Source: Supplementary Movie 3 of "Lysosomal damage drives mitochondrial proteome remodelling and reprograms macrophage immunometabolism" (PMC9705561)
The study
The authors damage lysosomes in macrophages derived from human induced pluripotent stem cells (iPSDM) and ask whether limited leakage of lysosomal contents affects other organelles, particularly mitochondria. One damaging agent is LLOMe, a compound that accumulates in lysosomes and injures their membrane.

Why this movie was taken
To follow lysosomes and mitochondria together in one living cell during LLOMe treatment (0.5 mM). The cell expresses Lamp1-mNeonGreen, a lysosomal membrane marker (magenta). Mitochondria are loaded with MitoTracker Deep Red, used here as a readout of membrane potential and shown on an RGB rainbow intensity scale (the direction is not stated; usually blue is low and red is high). Three stacked panels, apparently: top, merge; middle, MitoTracker; bottom, Lamp1. Live super-resolution imaging, 21 frames, 30 s apart (about 10 min); the printed number is a frame counter. The exact moment of LLOMe addition is not given. Scale bar 10 µm.

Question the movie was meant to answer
How do the mitochondrial signal and the Lamp1-labelled structures behave over time under LLOMe, and is this the same everywhere in the cell?

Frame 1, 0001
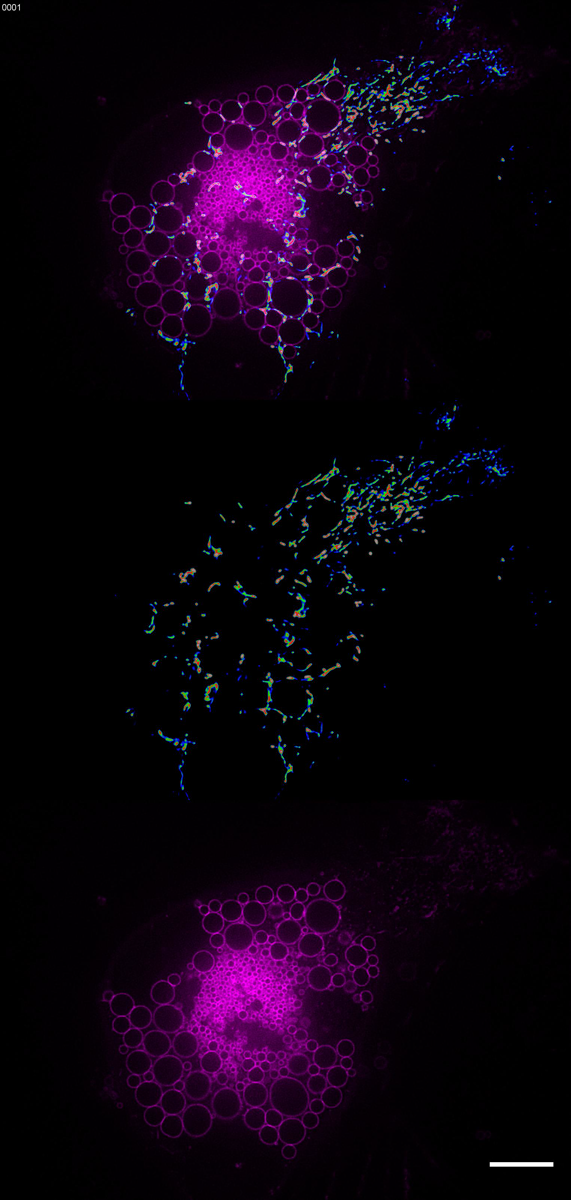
This human iPSC-derived macrophage carries two organelle systems in one cytoplasm. Its lysosomes are acidic, hydrolase-filled compartments whose limiting membrane, marked by Lamp1, keeps proteases such as cathepsins away from the cytosol. Its mitochondria pump protons across their inner membrane, and the resulting potential draws in MitoTracker. LLOMe accumulates in lysosomes, where cathepsin C is known to convert it into membrane-damaging polymers. The experiment asks whether the resulting leakage disturbs mitochondria, and whether proximity to lysosomes matters.

The lysosomal system is already strikingly vacuolated: Lamp1 outlines large, dark-lumened spheres, the biggest about 5–6 µm across, packed around a dense cluster of much smaller Lamp1 compartments. Osmotic swelling after membrane injury, or fusion, could produce these, but without the time of LLOMe addition I cannot tell whether they preceded it.

Mitochondria still hold dye, so many are probably polarised. Those in the cell body are sparse short rods and threads squeezed between vacuoles, some curving along their membranes, with many high-signal segments. A denser population fills an extension with little Lamp1, its signal weaker toward the far end. The cell thus offers an internal comparison between lysosome-rich and lysosome-poor regions, with no obvious mitochondrial loss of signal beside the vacuoles yet.

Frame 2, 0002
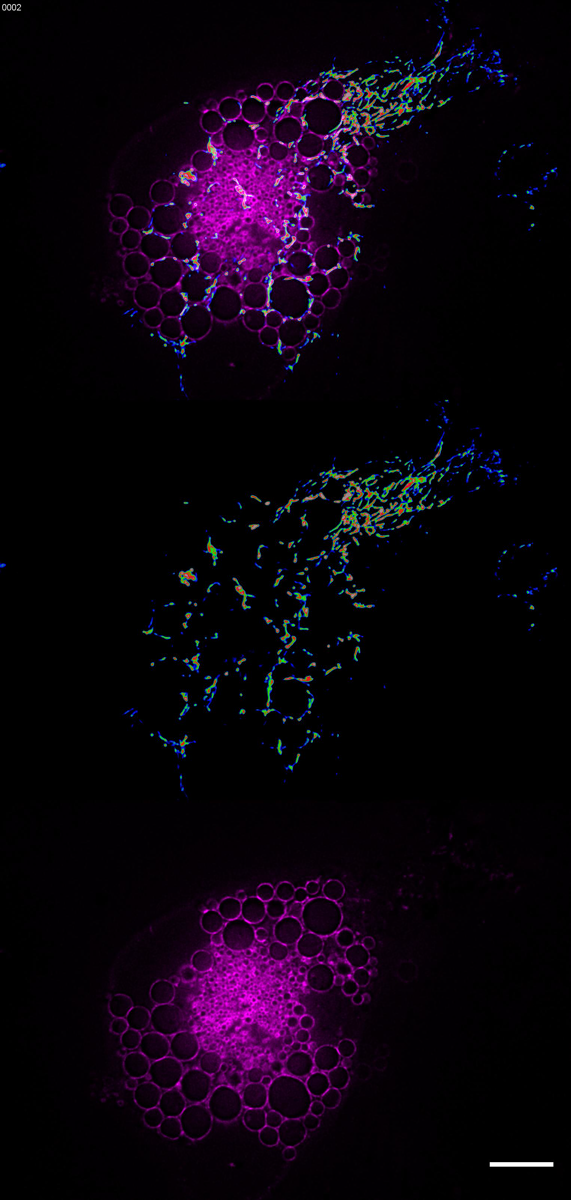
The large lysosomal vacuoles are cut wider in this section, but swelling is not the only reading. Vacuoles of about 3–6 µm read some 7% wider, the two biggest going from roughly 6 µm to 6.5–7 µm, and neighbouring rims now press together. LLOMe could drive osmotic swelling within 30 seconds. However, vacuoles near 2 µm widen less consistently and tend to read narrower, while most Lamp1 puncta in the extension drop out of view. A focus shift toward the mid-planes of the big vacuoles explains all of this together, so rapid swelling is possible but not shown. Outlines stay continuous, with no clear fusion or collapse, although an intact Lamp1 outline cannot exclude small leaks that let protons or proteases through.

The small Lamp1 compartments at the centre look less distinct, and signal partly fills the gap between them, which fits the focus shift better than lysosomal breakdown.

Mitochondria between the vacuoles shift or come into focus, and a compact high-signal group sits at the edge of the lysosome cluster. Many mitochondria touching vacuoles still retain dye, and those in the extension read stronger. There is still no convincing depolarisation, near lysosomes or away from them.

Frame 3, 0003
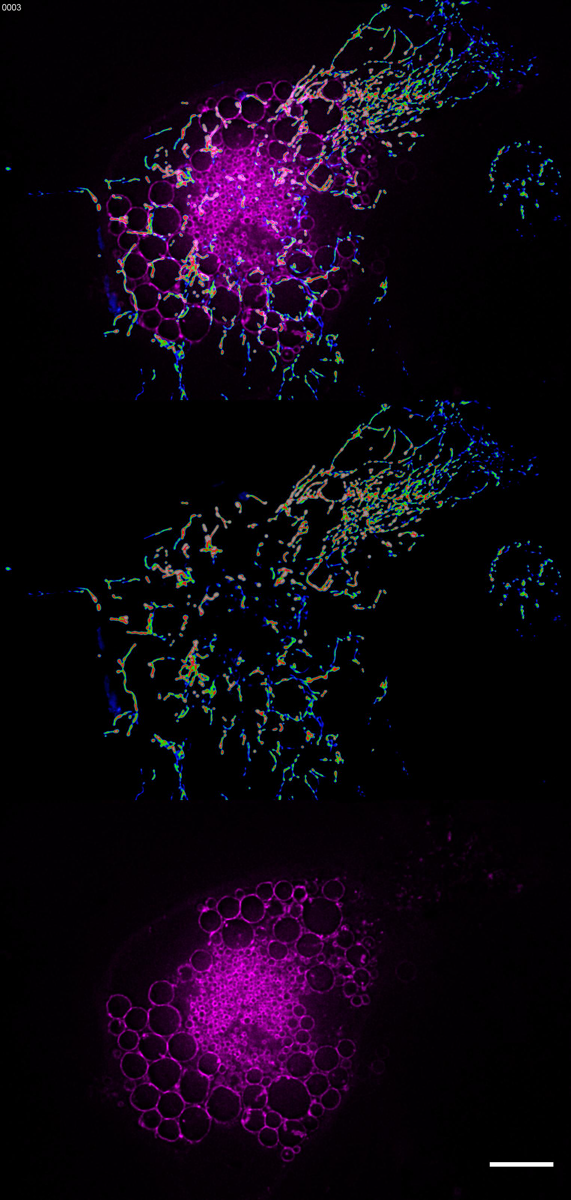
The cell's mitochondrial network proves far more extensive than the first two frames suggested, and it remains dye-loaded beside the damaged-looking lysosomes. Long threads now run between the vacuoles, one cups a vacuole near the base of the extension, and others radiate into the thin periphery. Thirty seconds is too short to build this many mitochondria, and signal also rises in the separate ring-like group outside the main cell, so a focus shift is the likeliest cause rather than hyperpolarisation. Sharper small lysosomes and new Lamp1 puncta in the extension fit that reading. My earlier description of cell-body mitochondria as sparse therefore probably reflected the optical section.

The large vacuoles keep their arrangement and continuous rims. A few now show Lamp1 patches within their outlines, either internal membrane or small lysosomes lying above or below. High-signal mitochondria still touch vacuoles, while the extension's far end stays weaker, so proximity to lysosomes has not visibly cost mitochondria their potential.

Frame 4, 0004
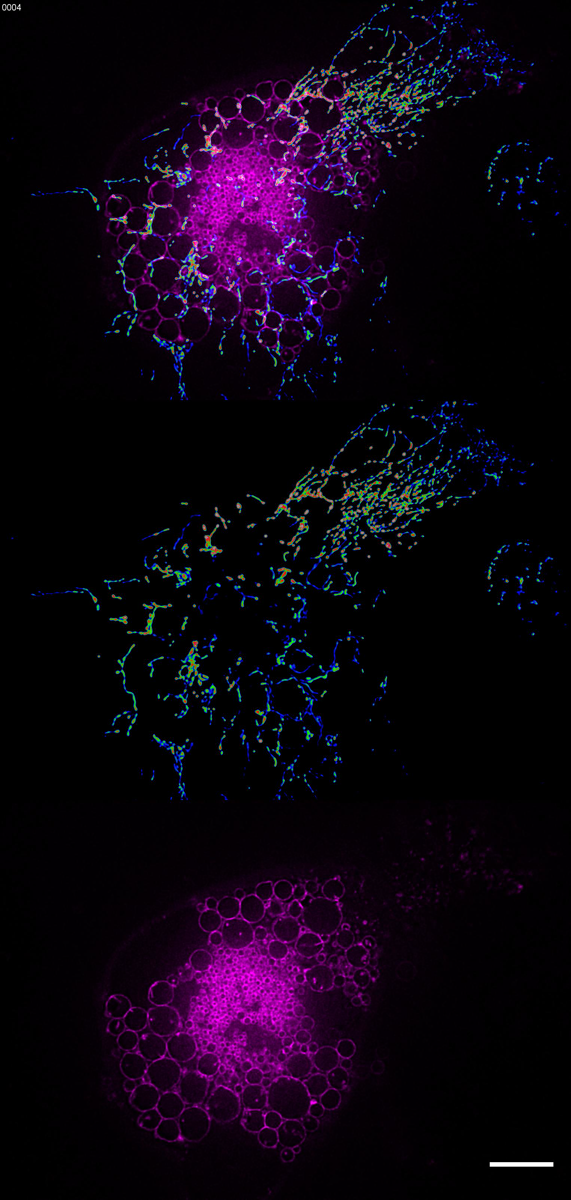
Mitochondria lose MitoTracker signal over this interval, the first change that could mean falling membrane potential. Threads keep their courses along the vacuoles to the lower left and around the largest lower vacuole, but drop from high to middle or low signal, so these are largely the same organelles holding less dye. The mitochondrion cupping the vacuole near the base of the extension fades strongly, while many segments just inside the extension remain high. The compact group beside the small-lysosome cluster also keeps bright segments, so contact with lysosomes alone does not predict the loss.

Leaked lysosomal contents could be impairing mitochondria, but the far extension and the separate group outside the main cell dim too. Focus change or bleaching may therefore contribute, and the beaded look of fading threads need not be fission.

Lamp1 membranes do not fade in parallel: vacuole rims stay continuous, small lysosomes remain sharp, and more vacuoles near the extension show internal Lamp1 patches.

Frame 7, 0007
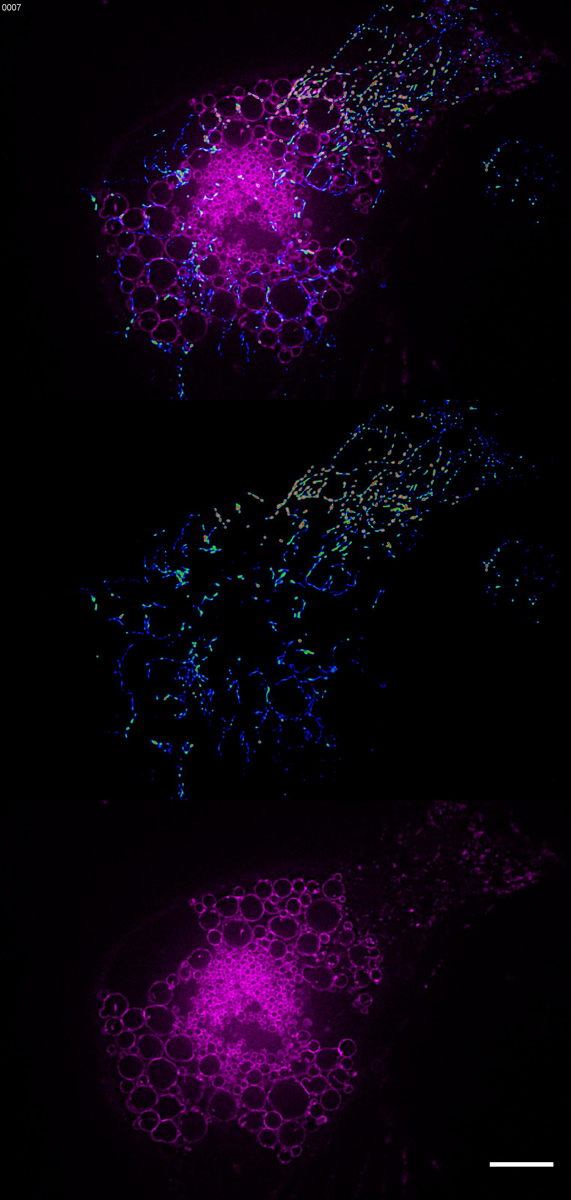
Mitochondria lose MitoTracker across the whole cell, and a regional difference emerges in how much high signal survives. Total signal falls by about half in both the vacuole-filled body and the extension. The body, however, loses most of its brightest stretches, while the extension keeps about half and mitochondria among the vacuoles at its base fade least. The body's loss is steepest in the first 30 seconds, the extension's in the last 30. Falling membrane potential, perhaps from leaked lysosomal contents, fits. Proximity is not decisive, since bright mitochondria still lie against vacuoles next to the extension.

Mitochondria also become shorter pieces, and in the extension bright beads. Fission or pearling is possible, dim links dropping below display threshold would look similar, and in fibroblasts illumination of red mitochondrial dyes can itself cause beading (PMC11853634).

The lysosomal vacuoles begin to lose their tense, round form. One beside the largest lower vacuole gains a hooked inward fold, several at the cell's edge and near the extension become lobed, and one mid-sized vacuole becomes a hazy patch. Slackening after fluid loss would do this, while the hazy one may simply leave the section. Most rims stay continuous, without gross rupture. More Lamp1 puncta in the extension and faint rows beyond the cell body suggest focus drift, though uniform bleaching alone would not explain the uneven dimming.

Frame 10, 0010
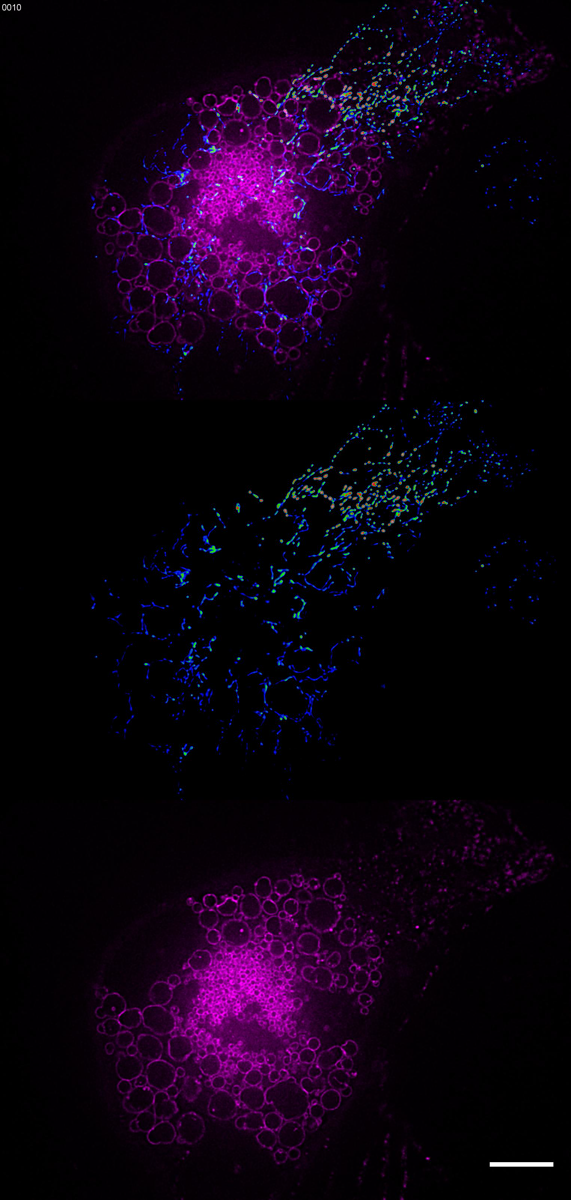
Mitochondria in the vacuole-rich cell body end this interval with about a quarter less MitoTracker, while the extension ends about where it began, so the regional difference persists. The clearest losses are along the outer vacuoles and in the thin strand below them; threads around the largest lower vacuole mostly remain in place at low signal. Weaker membrane potential there, perhaps after lysosomal leakage, fits the pattern.

The loss is not steady: mitochondria throughout the cell dim, rebound within 30 seconds, most strongly in the extension, then partly dim again. Such a shared swing looks more like focus or acquisition variation than coordinated repolarisation, so the steep early loss I described may not be true kinetics. Extension pieces also read longer during the rebound, so part of their beading is dim links near threshold. The separate group outside the main cell ends dimmer, and Lamp1 streaks outside the cell body sharpen, keeping focus drift in play.

Loss of vacuole turgor becomes more widespread. The largest lower vacuole turns angular and gains a small inward notch, and several neighbours are now lobed or indented. Fluid loss, added membrane or crowding could each cause this. The largest one's Lamp1 rim stays continuous, without visible rupture.

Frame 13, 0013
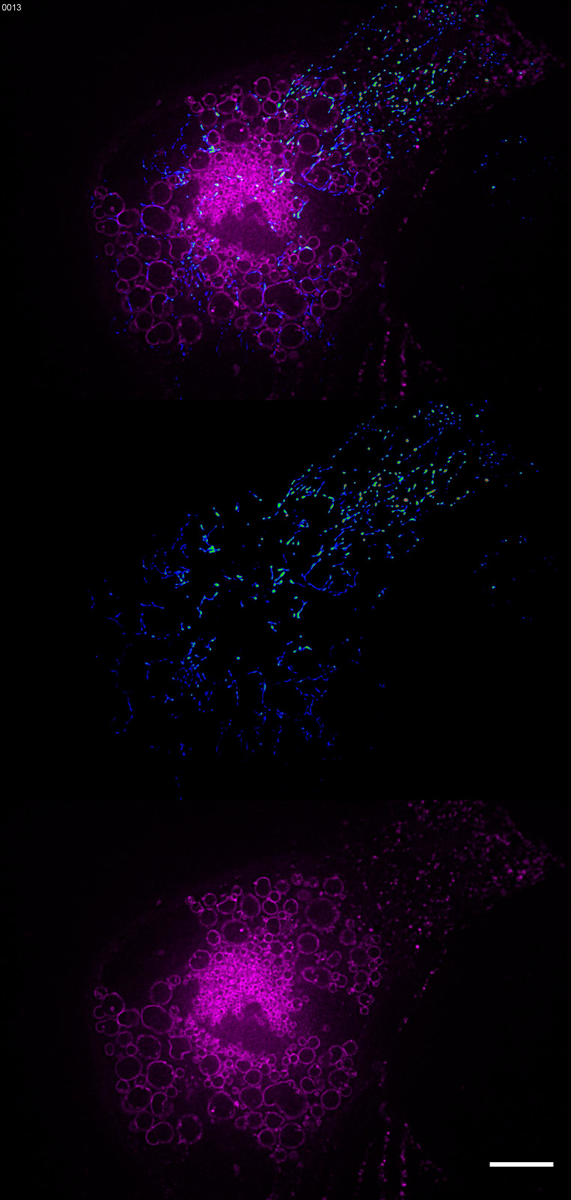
Mitochondria in the extension now lose MitoTracker steadily, so their higher signal looks more like delay than protection. Over 90 seconds their total falls by just over half, and at the base the strongest segments drop step by step to middle or low signal, with no rebound like the last one. The cell body, already low, falls by less than a third, least beside the small-lysosome cluster, and the regional contrast narrows. Falling membrane potential could be spreading into this lysosome-poor region, through diffusing lysosomal contents or a cell-wide stress. Bleaching or focus drift would also dim the brightest mitochondria most visibly, and the group outside the main cell fades too, though erratically. Extension mitochondria look like separated short pieces, consistent with fission or with dim links falling below threshold.

The notch in the largest lower vacuole deepens until it is bean-shaped, with small Lamp1 spots along one fold, and several smaller vacuoles become concave or deeply folded. Their membranes are probably slack for the volume enclosed, from fluid loss or added membrane, though neighbours may be pressing in. The side of the largest vacuole away from the centre grows hazy, and others become studded or blurred, from membrane folding or from leaving the section. Most rims can still be followed, so leakage, if any, occurs without visible wholesale rupture.

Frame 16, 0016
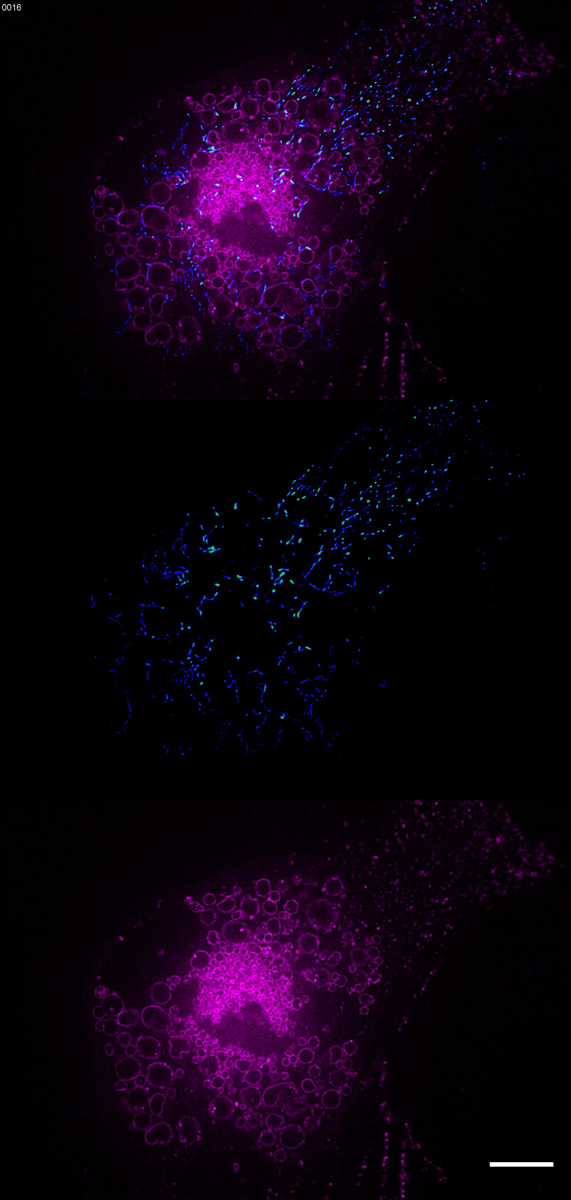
Mitochondria in the extension continue to lose MitoTracker stepwise, halving again over 90 seconds without rebound until few high-signal segments remain. Those in the cell body fall by only about a tenth, and several beside the small-lysosome cluster are now among the strongest in the cell, so the earlier regional difference has largely disappeared. Falling potential reaching the lysosome-poor region late fits this, but a simple gradient of damage away from lysosomes does not. Lamp1 puncta in the extension stay nearly as strong while its mitochondria fade, so loss of focus on the whole region is not a sufficient explanation. The mitochondria outside the main cell nearly disappear too, however, so bleaching or a response shared by both cells remains possible.

The largest lower vacuole changes further: part of its dark lumen fills with granular Lamp1 signal, its outer rim becomes hard to trace, and a sharp curved rim remains on the side facing the small lysosomes. It is not alone. The large vacuole at the base of the extension and others at the lower edge also become granular or studded, while some neighbours keep sharp outlines. Vacuoles may be flattening or folding, or the section may graze their surfaces; rupture is possible but not shown.

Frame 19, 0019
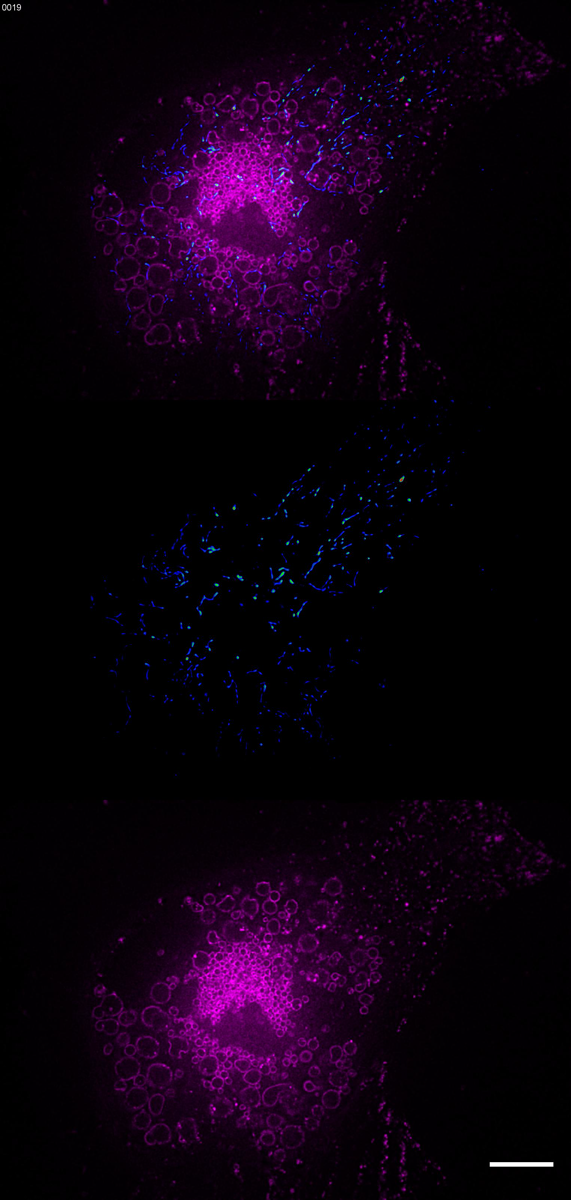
Mitochondria in the lysosome-poor extension keep losing MitoTracker, most obviously toward its far end, where about nine-tenths of the remaining signal goes and few stay above the display threshold. Those beside the small-lysosome cluster lose about a fifth and hold low-to-middling signal on nearly unchanged courses, and the dim threads among the lower vacuoles persist. The initial contrast is thus now partly reversed: the mitochondria nearest the densest lysosomes are among the best retained. A later, cell-wide fall in potential would fit this better than damage declining with distance from lysosomes. Lamp1 puncta in the far extension again persist while its mitochondria fade, so focus drift alone explains the loss poorly, though bleaching or a different mitochondrial depth could still contribute. One extension segment reads very high in the last frame only, too brief to call repolarisation.

The largest lower vacuole keeps its granular patch and partial rim, now strongly curved. More of its neighbours, and several vacuoles near the extension, lose their clear dark lumens and become granular or broken-looking, although the indented one at the lower edge keeps its outline. Deflation, membrane remodelling or a section grazing their surfaces could produce this. Lysosomal shape change is therefore still spreading, without direct evidence that membranes have ruptured.

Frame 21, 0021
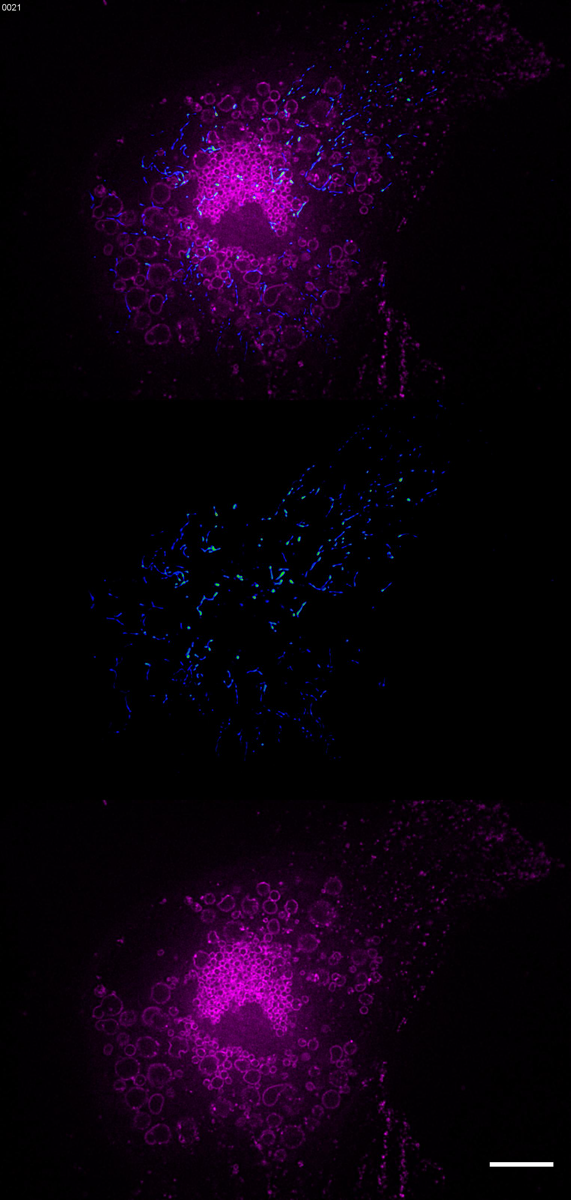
Mitochondria in the cell body stop losing MitoTracker overall: their signal dips, then recovers within 30 seconds to at least its earlier level, strongest beside the small-lysosome cluster. This shared swing is more likely focus or acquisition variation than rapid repolarisation. A few dim stretches reappear on the same courses, but mitochondria remain mostly short pieces, so real fragmentation and links hidden below threshold are still not separated.

Mitochondria at the extension's far end remain almost undetectable and do not share the recovery, and the briefly very high segment returns to middling signal. The movie thus ends with polarised mitochondria probably persisting among lysosomes, while the extension has lost its initial advantage. Lysosomal leakage could have driven the uneven loss, but bleaching and focus remain unresolved.

The largest lower vacuole ends as a curved, hooked rim beside its granular patch, as though much of its membrane had folded inward. Other vacuoles, below it and near the extension, are blurred, granular discs, perhaps slack, remodelled or cut near their surfaces. The small-lysosome cluster and many smaller Lamp1 rims persist, arguing against wholesale lysosomal rupture but not against limited leakage.

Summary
This macrophage keeps hydrolases inside Lamp1-bounded lysosomes, while its mitochondria retain MitoTracker largely through their membrane potential. LLOMe injures lysosomal membranes, so leaked contents could reach and impair mitochondria. At the first frame (0 min) the lysosomes already form large round vacuoles, up to about 6 µm, around a cluster of small compartments, and mitochondria hold dye beside them and in a lysosome-poor extension. The big vacuoles read wider at 0002, and the mitochondrial network appears extensive by 0003 (1 min), both probably through focus shifts. From 0004 (1.5 min) mitochondria lose signal everywhere, fastest in the vacuole-filled body. By 0010 (4.5 min) those at the extension's base are clearly the strongest. They then fade steadily, and by 0016 (7.5 min) the contrast has largely gone. At 0021 (10 min) about a fifth of the 0003 signal persists beside the small-lysosome cluster, against about 4% at the extension's base and almost none at its far end. Meanwhile vacuoles become lobed or folded from about 0007 (3 min), and by the end most large ones have lost a clear, round, dark lumen. The small-lysosome cluster persists, so wholesale lysosomal rupture is not seen.

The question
The movie answers partly. Mitochondria lose MitoTracker unevenly: compare 0003 with 0010, when the vacuole-rich body is low and the extension's base still high, then 0016 and 0021, when the extension has faded as well. Lamp1 structures also respond unevenly: large vacuoles fold, then turn granular or blurred, while the small-lysosome cluster remains. The response therefore differs by region and time, and a fixed rule that mitochondria nearest lysosomes lose most fails by the end. Falling potential after limited leakage fits, but leakage itself is not measured. Lamp1 puncta hold steady in the extension while its mitochondria fade, so focus drift alone explains that late loss poorly. Without an untreated control, the LLOMe time or a potential-independent mitochondrial marker, bleaching, phototoxicity and dye redistribution cannot be separated from depolarisation.

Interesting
First, many large vacuoles slacken: neighbours fold by 0007, the largest lower one is notched by 0010, bean-shaped by 0013 and partly granular by 0016, ending as a hooked rim. They may lose fluid through small leaks or gain membrane during repair. The folding is fairly certain, the cause is not, and granular discs may be sections grazing the vacuole surface. Volumetric imaging with dextrans of different sizes, galectin-3 and ESCRT reporters would test it.

Second, mitochondria beside the small lysosomes retain signal relatively well at the end. Those lysosomes may be less leaky than the vacuoles, or these mitochondria more resistant. My confidence is low to moderate, because focus changes. Cathepsin-activity and pH probes with a ratiometric potential dye would help, with cathepsin inhibition testing cause.

Third, Lamp1-positive rows lie beyond the cell body. They are faintly present at 0001, vanish at 0002 and return by 0007, as a focus change would produce. They then strengthen severalfold to 0021, although puncta in the extension level off by about 0010–0012. Several puncta stay in place between frames, so accumulation or better focus along fixed structures is more likely than rapid travel. The rows may belong to a thin edge of this cell or a neighbour. Faster z-stacks with a membrane label and microtubule disruption would distinguish these.

